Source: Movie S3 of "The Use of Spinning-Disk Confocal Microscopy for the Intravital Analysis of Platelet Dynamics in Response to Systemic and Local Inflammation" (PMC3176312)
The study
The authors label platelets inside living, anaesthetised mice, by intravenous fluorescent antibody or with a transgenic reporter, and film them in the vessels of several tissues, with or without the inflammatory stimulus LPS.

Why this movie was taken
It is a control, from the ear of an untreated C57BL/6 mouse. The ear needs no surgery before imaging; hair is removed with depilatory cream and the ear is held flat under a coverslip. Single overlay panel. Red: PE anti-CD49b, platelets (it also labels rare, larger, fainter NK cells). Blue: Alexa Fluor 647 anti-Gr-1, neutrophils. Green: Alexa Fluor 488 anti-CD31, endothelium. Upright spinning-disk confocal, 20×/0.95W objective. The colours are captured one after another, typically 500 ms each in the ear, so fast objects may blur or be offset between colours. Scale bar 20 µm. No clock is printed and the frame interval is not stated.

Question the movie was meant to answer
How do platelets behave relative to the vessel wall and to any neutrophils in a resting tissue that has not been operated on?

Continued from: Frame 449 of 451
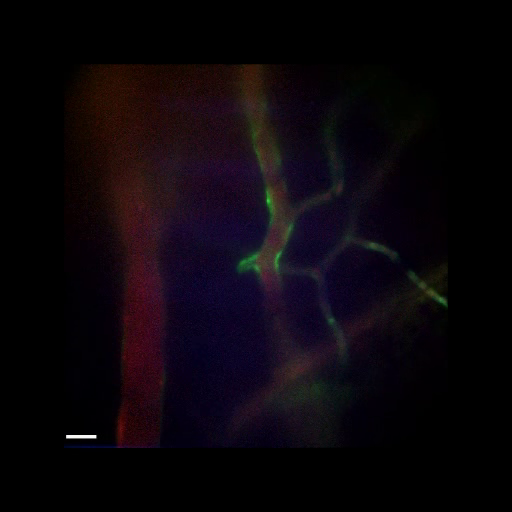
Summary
The resting ear's microvessels carry platelets past an endothelium that permits contact, and occasionally long contact, but in this movie no growing thrombus. Anti-CD49b remains mostly a haze in the larger lumen, consistent with fast-moving platelets plus possible unbound antibody. In narrow capillaries, platelets pass singly or in short files, pausing at forks and bends (frames 14–37, 248–271, 290–319). A 60 µm beaded row in the CD31-outlined vessel at 117 clears by 122. Its side branch holds platelet-sized signal across three captured images (320–332), then clears by 338 and is revisited at 419–422. The longest contacts are in the larger vessel. A far-wall point stays through twelve images (26–97) and leaves; a near-wall point stays through three (200–217), then appears 18 µm along; another, fainter, stays in all 33 images from 254 to the end. None grows. The largest signal, a 20 µm granular patch at 365, is gone in the next image. Nitric oxide and prostacyclin from endothelium restrain platelets (PMC4799935), and intact endothelium conceals collagen; none was tested here. The file holds 75 captured images, each shown for about six frames. With three colours at the typical half second each, images would be at least 1.5 s apart, so the two longest contacts would last at least about 16 s and 48 s; the true interval is unknown.

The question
The movie partly answers the question. Resting platelets mostly flow, with sparse wall contacts that are usually gone by the next captured image. A few lone points hold much longer, so stable adhesion of single platelets does occur or is closely mimicked, but none visibly recruits a stable aggregate. Frames 26–98 show a long hold and release, 200–226 a shorter hold with movement along the wall, 320–338 loss at the side branch, and 362–368 the largest signal clearing. The near-wall point present since 254 is never seen to leave; it could be a platelet or antibody-labelled debris. The neutrophil part is unanswered: no Gr-1-positive neutrophil appears, although such cells are obvious in the same study's brain control movie. One field, without an LPS comparison, also cannot establish a contact rate.

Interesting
1. Long contacts and repeat contacts cluster on a few wall sites: two stretches of the larger vessel's walls, each roughly 20–25 µm long, and the CD31-outlined vessel's side branch (188–205, 224–235, 320–332, 374–405, 416–427). Local slow flow or exposed von Willebrand factor could favour contact. The clustering is fairly certain; its cause is not, and the faint point from 254 could be fixed antibody. Test with a platelet reporter mouse, an isotype control and GPIb blockade.

2. The 20 µm patch at 365 may be a loose platelet group or an NK cell. Far-wall signal at about its level in the images that follow could be platelets it left behind. Confidence is low because it appears in one image. Test with a second platelet marker, NK1.1 and faster imaging.

3. The identity of the CD31-outlined vessel is unsettled. In the upper loop, signal above the bend tends to precede signal at the bend or in the connecting segment more than the reverse, which suggests drainage into it and so a venule; bend-to-segment order alone is no commoner than the reverse. Yet its CD31 is several-fold stronger than the larger vessel's, and in the same study's brain control the CD31-bright vessel is the arteriole, although focus depth could also cause the difference here. Outward flow beyond the distal fork (164–181, 308–325, 428–439) would need a supply other than a vessel that drains this region. Confidence is low to moderate. Test by tracking labelled red cells and staining arteriolar smooth muscle.

